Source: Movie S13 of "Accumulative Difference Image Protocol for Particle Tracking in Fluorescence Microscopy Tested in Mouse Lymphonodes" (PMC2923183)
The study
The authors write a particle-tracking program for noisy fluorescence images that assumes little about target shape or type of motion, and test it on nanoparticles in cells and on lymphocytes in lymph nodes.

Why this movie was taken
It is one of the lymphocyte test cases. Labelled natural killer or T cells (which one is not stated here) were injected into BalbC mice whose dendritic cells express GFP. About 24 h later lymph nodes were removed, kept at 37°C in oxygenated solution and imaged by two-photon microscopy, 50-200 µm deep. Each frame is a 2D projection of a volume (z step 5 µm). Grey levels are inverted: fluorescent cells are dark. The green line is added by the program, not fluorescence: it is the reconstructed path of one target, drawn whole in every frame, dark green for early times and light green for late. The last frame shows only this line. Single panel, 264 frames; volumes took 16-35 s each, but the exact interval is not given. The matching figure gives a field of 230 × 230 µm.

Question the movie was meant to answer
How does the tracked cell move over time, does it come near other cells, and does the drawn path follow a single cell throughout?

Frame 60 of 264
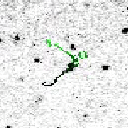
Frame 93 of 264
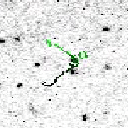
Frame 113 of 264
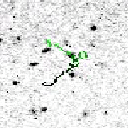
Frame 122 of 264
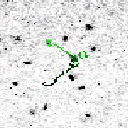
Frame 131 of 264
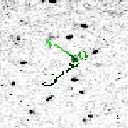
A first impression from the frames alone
An untracked cell shows a clear run, a stop of about 100 frames during a neighbour's visit, and renewed movement after the neighbour leaves. Seen: the cell enters around frame 53 and crawls about 85 µm on one nearly straight heading, roughly 1 µm per frame. It stops near frame 142 and stays within about 6 µm until about 241. A smaller cell comes up from below on its left side by 154-173, merges with it in projection around 188-196, reappears on its lower right by 203-211 and moves off to the right. The large cell then moves again, about 20 µm between 241 and 263. The notes treat these as separate shifts of an 'upper pair'. Joined up, they show arrest, visit, crossing and release, and the smaller cell seems to pass over, under or around the larger one rather than bounce back. Known from other work: T cells slow or stop on antigen-bearing cells and later resume. Inference: the stop may reflect a contact, perhaps with an unlabelled or dendritic cell. Because the stop begins while the small cell is still about 20-25 µm away, the visible visitor is unlikely to have caused it.

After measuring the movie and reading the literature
Lymph node cell runs, parks, then leaves
In one lymph node recording, one untracked labelled immune cell crawls straight for about 80 micrometres, stays almost still for about 100 frames while a smaller cell crosses it in the image, and later moves off in a new direction, and neither its stop nor its restart coincides with the smaller cell's arrival or departure.

This is one event in one stack, and the tests that would settle its cause (depth, dendritic-cell channel, calcium) cannot be run on the supplied files.

The first reader's observation holds. The large lymphocyte entering at the right crawls 82 µm between frames 56 and 138 along a nearly straight line. It moves 0.2 µm net over frames 140-186 and 6 µm over 140-240, then 18 µm over 242-263. Automatic linking joins it into one track. Neighbours moved independently, so this is not drift. The first reader missed that the cell leaves about 110° away from its old heading.

A smaller cell comes up from below, overlaps the large one from about 178 to 202 and emerges beneath it. Did they exchange identities? Their size order is the same on both sides, and darkness separates the pair almost completely before and after. But the evidence is not clean. The large cell had dimmed to the visitor's level at 98-112, its outline became rounder, and its resting position shifted by 5 µm across the crossing and stayed there. I put persistence of one cell at 80-85%.

The word "visit" suggests more than is shown. The stop begins with the visitor 25-28 µm away, so it very probably did not cause it. The restart comes 35-40 frames after separation, with the cells 27-30 µm apart. Release by the visitor is therefore unsupported, though one event cannot rule out a delayed effect, and the 5 µm shift leaves room for a small local displacement. The hidden partner that the first reader proposed is plausible and untested.

How unusual is it? Of 15 long tracks away from the edges, 5 contain a stop of at least 60 frames, 2 reach it after a run of about 15 µm or more, and only this cell then moves off again. With shorter stops of 40 frames, 2 of 18 show both legs. S12 shows the same cell because it is a crop of the same stack, so there is no independent repeat.

The paper describes only its tracked cells. This one sits unmarked in Fig 9, and Fig 4 concerns a different cell. The paper's general warning about chance passes at different depths applies here. Later work reports NK cells settling onto dendritic cells and T cells pausing without specific antigen, and cautions that low speed does not prove contact. The result is a clear single example of known go-stop-go motility with a probably incidental crossing, of modest interest.

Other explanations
1) Identity swap in the merger, about 15%. For: no z data, about 25 overlapping frames, brightness not constant (98-112), outline change, 5 µm shift. Against: size and darkness order kept (AUC 0.985 before, 0.999 after); outline rounding began before the overlap.

2) Visitor caused the stop, under 10%: it was 25-28 µm away at onset.

3) Visitor triggered the release with a delay, about 15%. For: order of events and the 5 µm shift during the crossing. Against: 35-40 frame lag and 27-30 µm separation at restart.

4) Visitor left as the body at 193, about 5%. Against: 23 µm jump in about 2 frames, overlap darkness raised until 202, separate body emerging at 202-208.

5) Motion along z hidden by the projection, about 10%. For: 2D projection of a volume about 50 µm deep. Against: steady size for about 100 frames; not a direct test.

6) Drift or stage artefact, under 2%: neighbours move independently.

7) Division at 202, under 3%: a second cell was seen merging first, and sizes return.

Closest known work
Nearest: PMC5009809 (opened, passages), a later explanted-node study citing Villa 2010. Same: two-photon lymph node, NK cells moving then in stable contact with a DC; about 45% contact DCs at steady state, but only 1% of interactions last 15 min or more, 12% after LPS, many over half an hour. Differs: DC channel and 3D tracks. Left as new: only that a parked labelled lymphocyte is crossed in projection by another labelled one and leaves later.

PMC5747518 (opened, passages). Same: spontaneous stop-and-go of T cells without specific antigen, linked to calcium. Differs: calcium reporter; calcium episodes of 30 s or longer, against a stop of about half an hour here.

PMC6743022 (opened, passages). Same: arrest inferred from low speed (below 4 µm/min), with the warning that this does not prove contact. Differs: virus-specific T cells; by its threshold even this run could count as slow.

PMC4865483 (abstract opening only): T cells exceed 10 µm/min.

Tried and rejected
Drift as the cause: rejected. Third body at 193 as the visitor's exit: rejected. Replication in S12 and S3: same stack, so not independent. Outline shape as an identity mark: unusable, changes before the merger. Brightness as an absolute identity mark: weak, as the large cell dims to visitor level at 98-112. Earlier claim that 7 of 18 tracks have long stops included edge cells; replaced by 5 of 15. Exact µm/min: frame interval not stated.

